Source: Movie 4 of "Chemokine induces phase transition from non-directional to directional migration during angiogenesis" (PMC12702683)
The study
The authors film living, anaesthetised zebrafish larvae to see how the endothelial cell leading a new vessel sprout (the tip cell) migrates through the hindbrain, and test what guidance signals do in it.

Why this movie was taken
It is one of two calcium movies of tip cells, each covering a different period of migration. The larva is 3 days old, with no mutation or drug treatment stated. Endothelial cells carry TagBFP (cyan, marks the vessels) and the calcium sensor GCaMP7a (yellow, brighter when calcium rises). Non-specific signal was masked out in some of the paper's other images; this movie is not listed among them, so yellow away from cyan may not be endothelial. Spinning-disc confocal, z-interval 6 µm; single panel, dorsal view, anterior to the top. The printed clock runs from 4575 to 7401 s over 68 frames, about 42 s per frame on average (the methods state 15 s scans). Scale bar 10 µm. No structures are labelled.

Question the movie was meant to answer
What does calcium do in the tip cell, particularly at its leading front, during this period, and how does the cell's shape and position change?

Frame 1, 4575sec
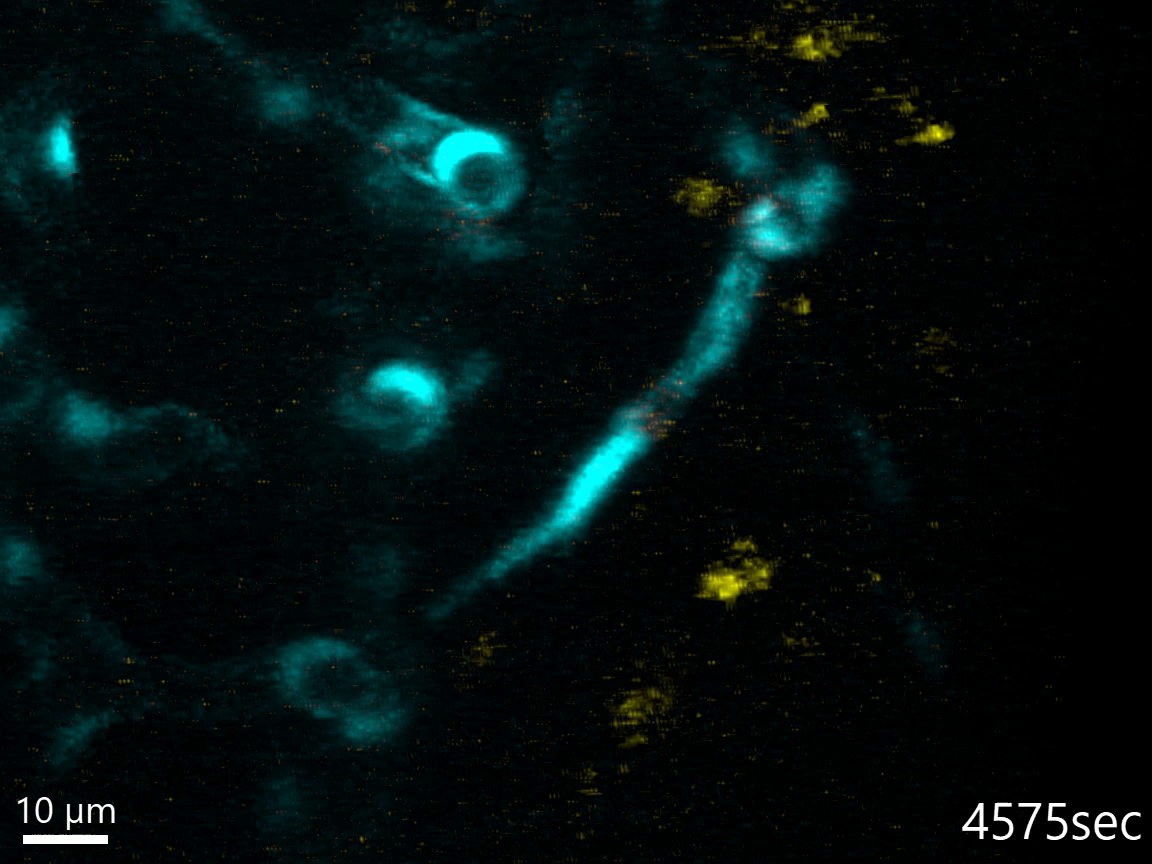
The system is a growing brain vessel in a 3-day-old hindbrain. A tip cell leaves an existing vessel, extends protrusions, pulls its body forward and eventually joins another vessel. In sprouting zebrafish endothelium VEGF receptor signalling drives calcium oscillations in both tip and following stalk cells (PMC4720519); these rises can act on actin, myosin and adhesion. GCaMP7a will show whether such rises occur at the tip cell's front, while TagBFP follows its shape.

The sprout is the slender strand, roughly 70 µm long, crossing tissue with few other vessels. Its thin end, tapering toward a ring-shaped vessel, is probably the leading front: in the study's earlier recording of what appears to be the same sprout (0-1774 s), this end was forked and pointed the same way, and another sprout in the study grew from the primordial hindbrain channel side toward a central artery with the same layout. The lobed anterior-lateral end is then the base, and may include a following cell. The dense TagBFP segment is probably the nucleus-containing body, since in that other sprout the densest TagBFP coincided with the labelled nucleus. Nearby rings are vessels cut across their lumens, their bright crescents probably bulging cell bodies.

Calcium looks low along most of the strand. GCaMP7a overlaps TagBFP weakly at the lobed end and more faintly beside the cell body, so any rise is local. The brighter GCaMP-channel patches lie off the vessels and cannot be assigned to endothelium.

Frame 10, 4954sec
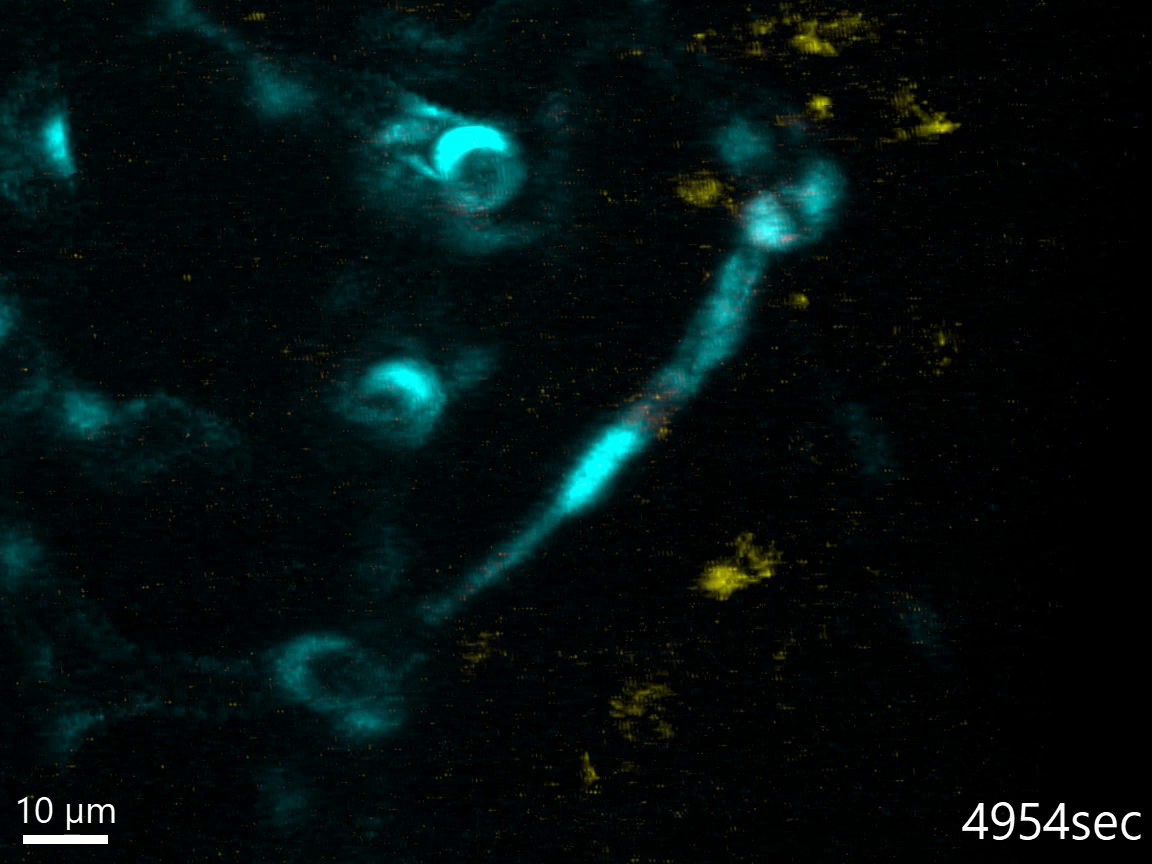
The endothelium at the lobed end, probably the base of the sprout, fires three brief, local calcium rises, and the thin leading process shows a fainter one of its own. At the lobed end GCaMP7a flares moderately at 4617 s and more strongly at 4701 and 4828 s, having fallen back by 4659, about 4786 and 4870 s. Each flare fills about 5-6 µm of the TagBFP-labelled tissue while the neighbouring off-vessel patch stays steady, so the source is probably endothelial. At 4912 s a weaker rise appears in the adjoining lobe alone. None of these enters the shaft or cell body. Such confinement could mean a restricted source with fast clearance, or that the lobed end belongs to a following cell; in trunk sprouts a calcium spike fills the whole cytoplasm of its cell (PMC4720519).

At 4954 s GCaMP7a rises faintly along about 12 µm of the thin process, in that frame only, so the front can still signal. At about the same time (4870-4954 s) a fine TagBFP spur appears in the gap between this tip and the ring-shaped vessel, perhaps a filopodium probing the target or a protrusion from the vessel itself. One coincidence cannot link the two.

The dense cell body stays in place, its thin-end edge receding by less than 2 µm. The faint GCaMP7a signal beside it persists without flashing, so it is better read as baseline or background.

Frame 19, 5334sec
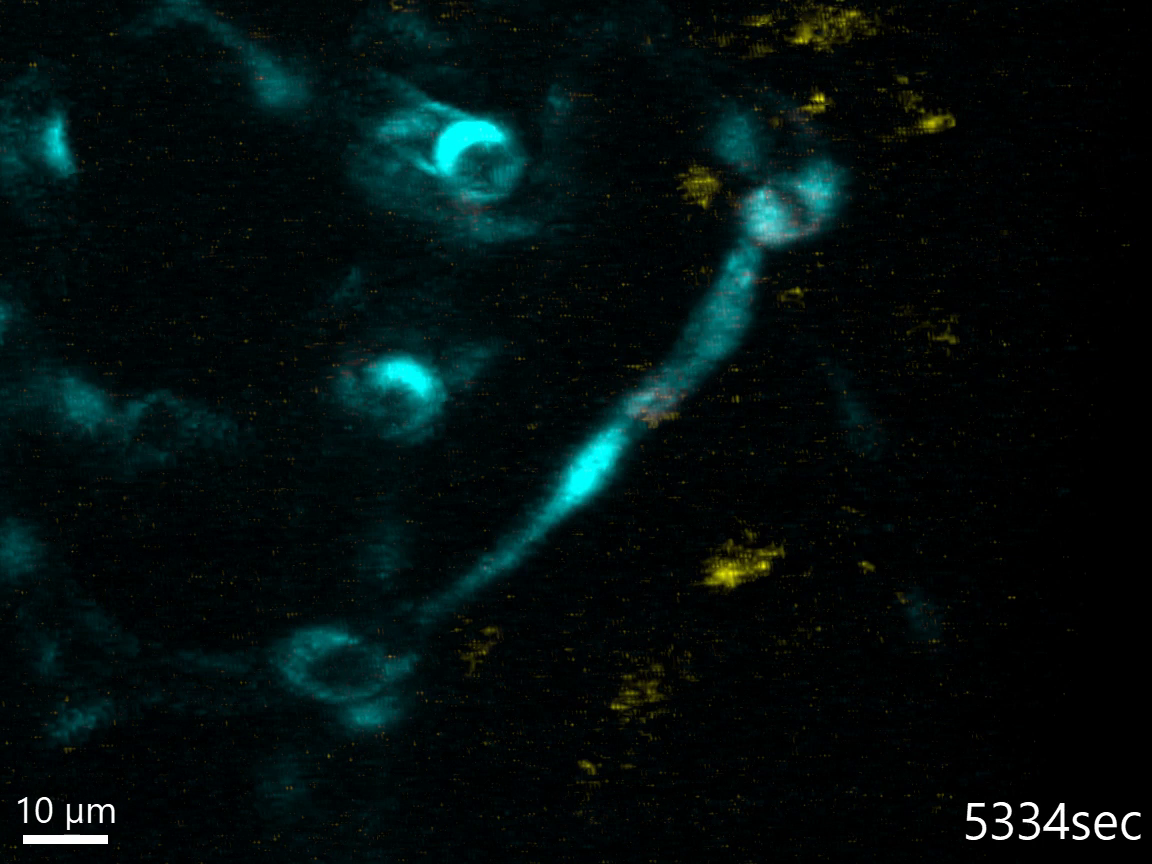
The tip cell makes first contact with the ring-shaped vessel. The fine TagBFP spur grows in the gap from 4954 s, and by 5081 s a thin thread bridges the blunt tip and the vessel. Its vessel-side part then thickens, so that by 5334 s TagBFP there has roughly doubled while the link to the tip is still slender. A filopodium probably touched the vessel and is filling with cytoplasm, though the vessel's own endothelium could have reached out; one membrane label cannot tell them apart.

The dense cell body begins to follow: its lobe-facing edge moves about 2 µm toward the vessel, almost all after the thread appears. This fits tension or motor pulling along a newly anchored process, but timing alone does not show cause.

The lobed end keeps firing. GCaMP7a flares strongly at 4997 and 5165 s, with a weaker, diffuse rise at 5081 s between them, and each is over one frame later. The strong flares fill roughly 6-7 µm and reach along the edge of the adjoining lobe. Peaks since 4617 s are about 1.5-3 min apart, though a slow frame rate could miss brief ones. Repeated firing with full recovery suggests a persistent trigger there, such as receptor signalling or membrane tension, which remains unknown. The shaft, cell body and contacting process show no clear rise after 4954 s, so contact forms without a calcium rise detectable at this sampling.

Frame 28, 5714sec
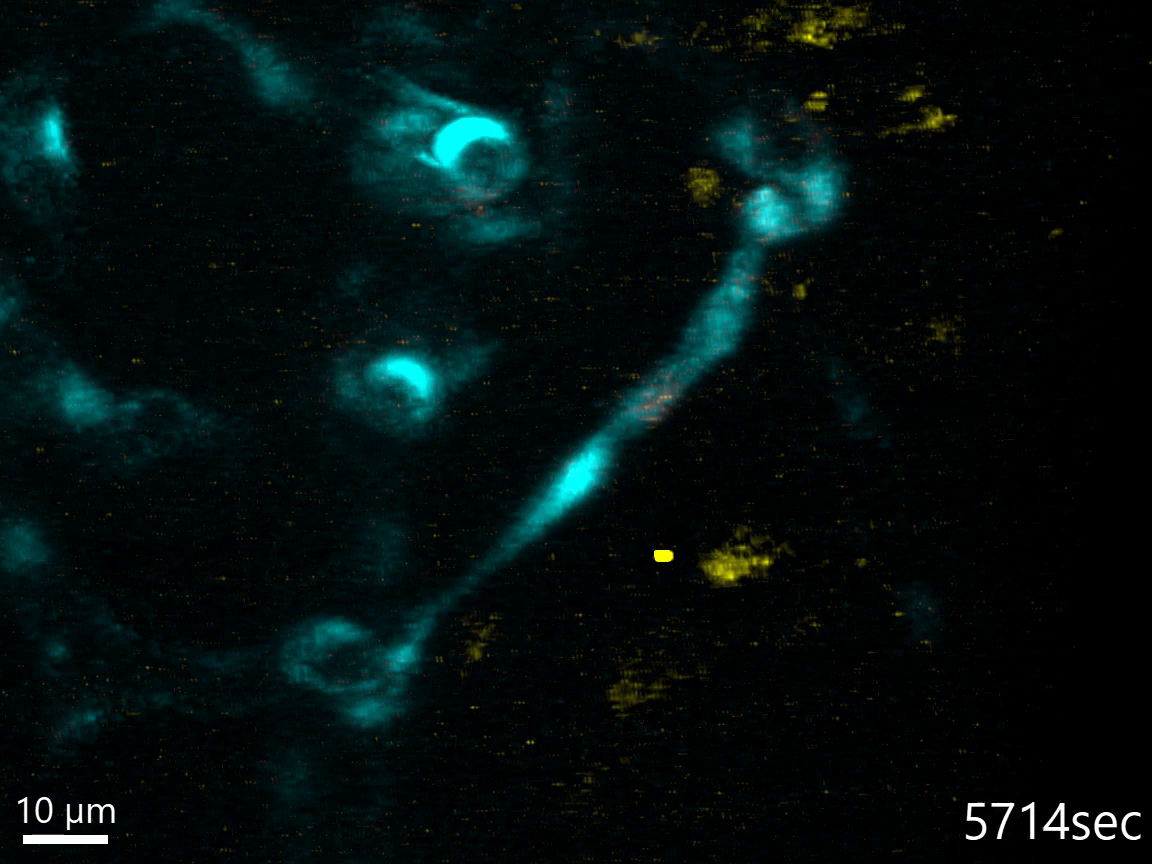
The tip cell consolidates its contact with the ring-shaped vessel while its body moves toward it. The slender thread widens into a continuous bridge by about 5418 s, and TagBFP at the junction about doubles between 5334 and 5714 s, so cytoplasm is probably filling the attachment. The dense cell body's lobe-facing edge moves about 3 µm the same way, the fastest shift so far, mostly by 5587 s. Nuclear and cytoplasmic advance toward a fresh attachment suits a process that now bears load, although the force itself is not measured.

Calcium firing at the lobed end fades at the same time. GCaMP7a shows only a modest rise at the lobe base at 5334-5376 s, then stays low there; at 5672 s a weak rise appears in the adjoining lobe alone. The trigger may have weakened once contact was made, or brief flares fell between frames. The front process and the junction show no rise, so the consolidation proceeds without detectable calcium signalling at the front. The GCaMP7a patch beside the strand persists without flashing and does not travel with the cell body, which supports reading it as background or a fixed structure.

A thread of GCaMP signal at 5503 s lies off the strand and cannot be assigned to it.

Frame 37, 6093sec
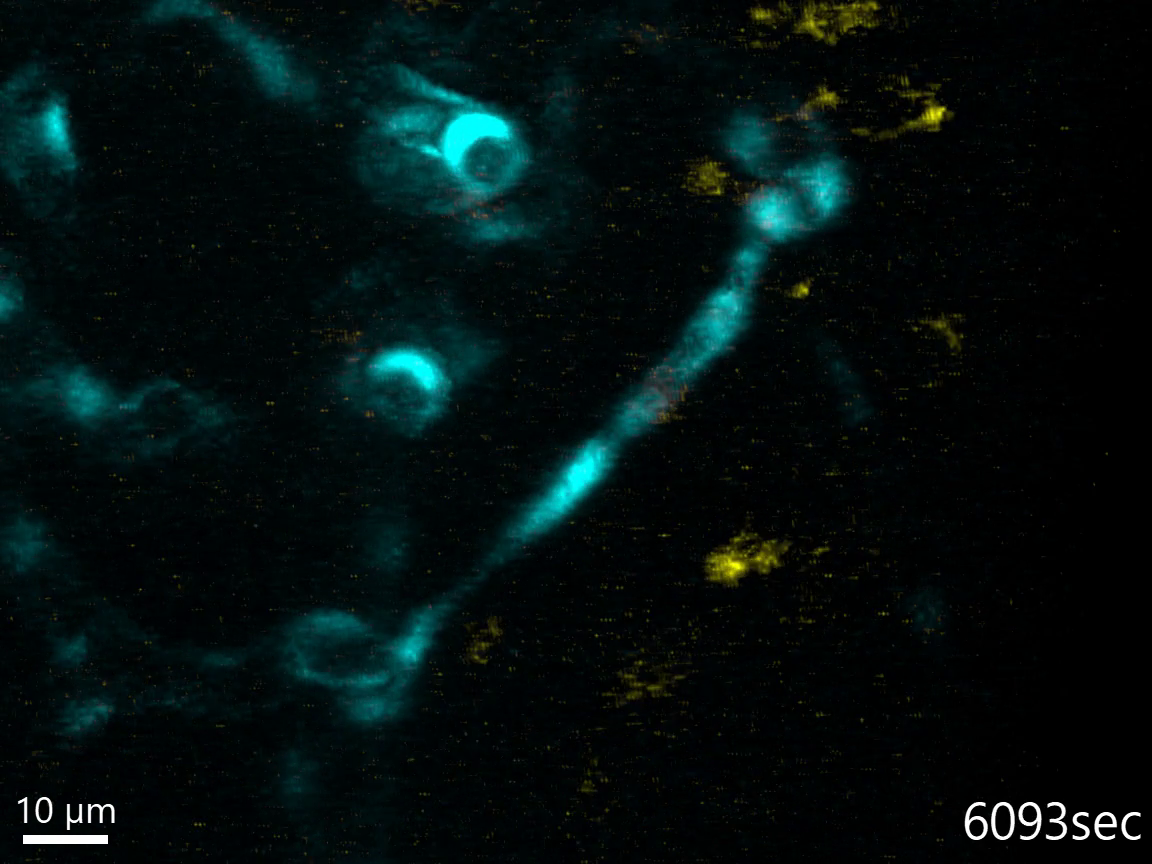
The endothelium at the lobed end resumes calcium firing while the tip cell holds its new contact. GCaMP7a is low there until 5967 s, flares strongly at 6009 s and is back near baseline by 6051 s. The flare fills roughly 6 µm of the TagBFP-labelled base, while the adjoining lobe rises only slightly and the shaft and cell body stay quiet. The site therefore remained able to respond about 14 min after its last strong flare. Intermittent input, such as a fluctuating receptor signal or membrane tension, could explain this, as could slow refilling of a local calcium store; the movie cannot separate them.

The cell body pauses: its lobe-facing edge makes almost no net progress, so the flare is not followed by a jump in position. By 6093 s the neck joining the shaft to the lobed end looks slimmer, perhaps as cytoplasm drains toward the contact or because this is a border between two cells, though a depth shift could contribute. The process remains joined to the ring-shaped vessel and the junction keeps its dense TagBFP, so the attachment is stable. Renewed firing at the base with none at the attached end shows that calcium activity here does not mark the leading front.

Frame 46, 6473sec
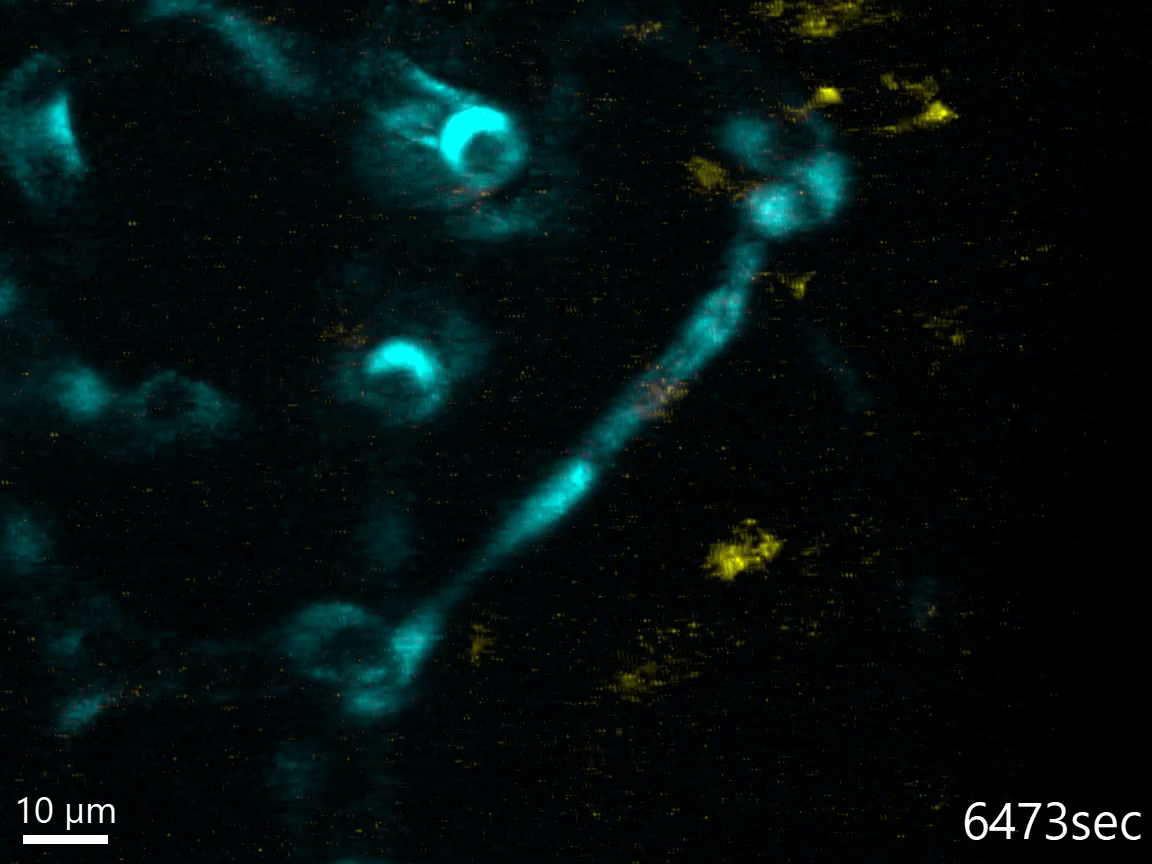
The dense cell body moves along the strand, away from the lobed end and toward the ring-shaped vessel. Its lobe-facing edge shifts by about 2-3 µm between 6093 and 6473 s and becomes more sharply bounded, while the thin process ahead of it thickens. Neighbouring vessels do not move that way, so tissue drift is an unlikely cause. Probably the nucleus and dense cytoplasm are being drawn toward the now stable contact, by actomyosin or microtubule motors; in another sprout of this study the labelled nucleus travels the same way along the process toward its target. This strengthens the case that the attached thin end is the leading side.

Calcium signalling is subdued: the lobe base shows only a modest GCaMP7a rise at 6262 s, weaker than the main earlier flares and gone by 6347 s. The shaft, cell body and contacting process do not flare, so the displacement has no detectable calcium rise of its own here. The lobed end stays in place, as expected for a base.

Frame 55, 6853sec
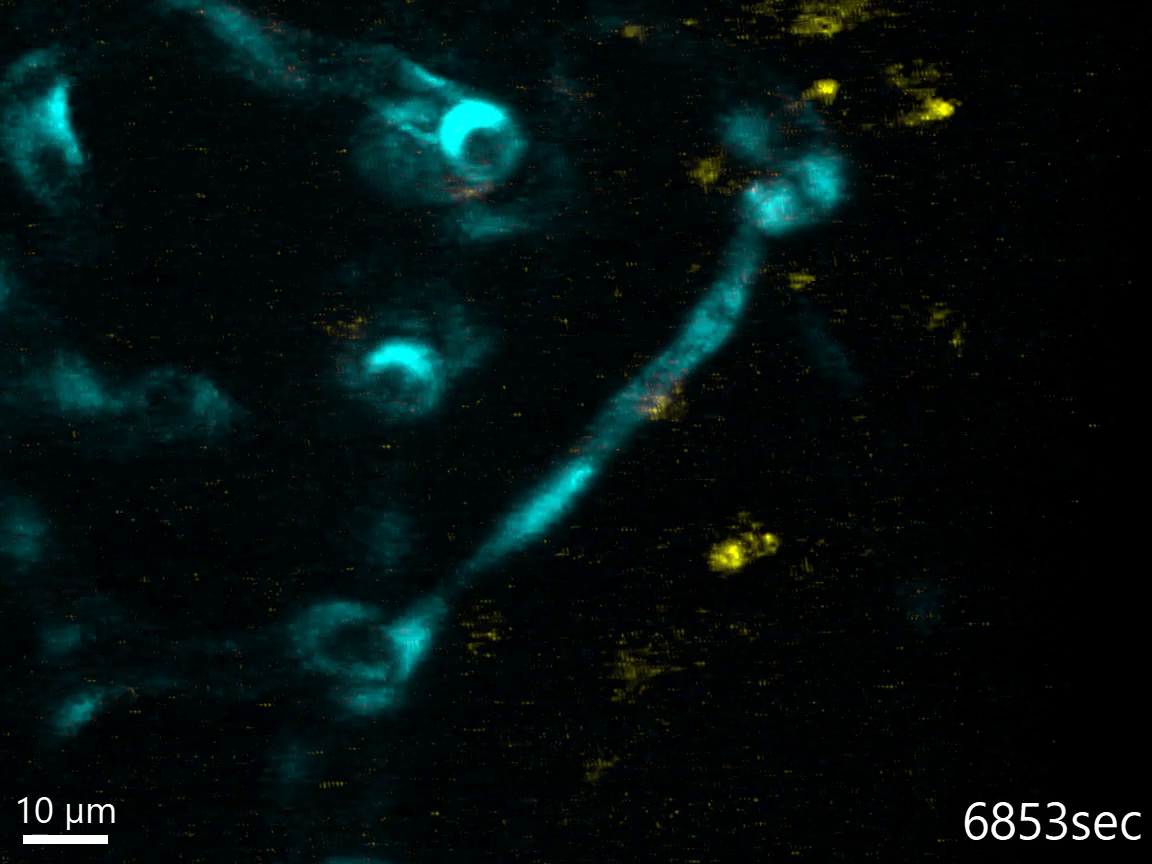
The endothelium at the lobed end fires another local calcium rise while the tip cell's body pauses. GCaMP7a is low there at 6726 s, flares at 6768 s and is back near baseline by 6811 s. Its brightest part, about 3 µm wide, sits at the edge of the lobe base, with a weaker rise across roughly 6 µm of the TagBFP-labelled region. This pattern could mean calcium enters or is released near that edge, then is diluted and pumped out before reaching the shaft, or that a cell border stops it there. After the weaker rise at 6262 s, it shows the source has not run down. The shaft, cell body and contacting process do not flare.

The dense cell body's lobe-facing edge stays put, so its movement toward the ring-shaped vessel has paused. TagBFP now tapers farther into the thin process and the junction brightens slightly, perhaps as cytoplasm spreads toward the persistent contact. A rounded TagBFP-poor pocket about 2 µm wide is visible in the shaft, near the lobed end, and persists at least from 6684 to 6811 s. Lasting several frames, it is more likely a vacuole or early lumen behind the nucleus than noise, though a depth change could reveal it.

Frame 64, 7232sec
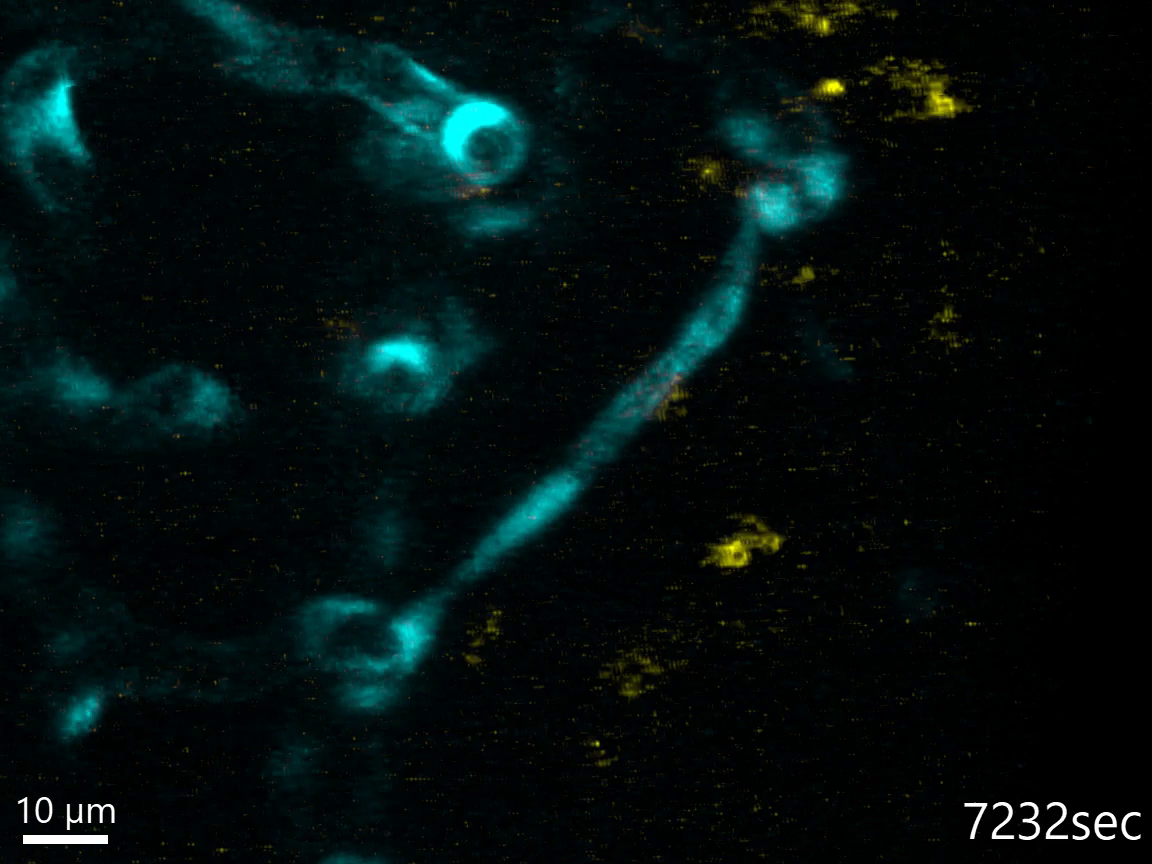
The endothelium at the lobed end fires twice while the tip cell's dense body resumes its move toward the ring-shaped vessel. GCaMP7a flares at 6895 s and again, somewhat weaker, at 7021 s, each over a few micrometres at the edge of the lobe base and each largely cleared one frame later; only faint rises follow at 7148-7190 s. Together with the 6768 s flare this makes three about 2 min apart, so the local trigger has returned to something like its early rhythm. The shaft and cell body do not flare.

The dense body's lobe-facing edge shifts about 3 µm, nearly all between 6895 and 6979 s. That is just after the 6895 s flare, but earlier shifts came without flares and most earlier flares without shifts, so the coincidence is weak evidence that one drives the other. A small depth shift could also contribute to so quick a step.

At 6979 s a dim GCaMP7a spot appears where the process joins the ring-shaped vessel, for one frame but clearly above its own usual level. It is probably a brief, weak calcium rise at the contact, though whether in the tip cell or the vessel wall is unresolved. The junction stays broad and dense in TagBFP, so the contact persists.

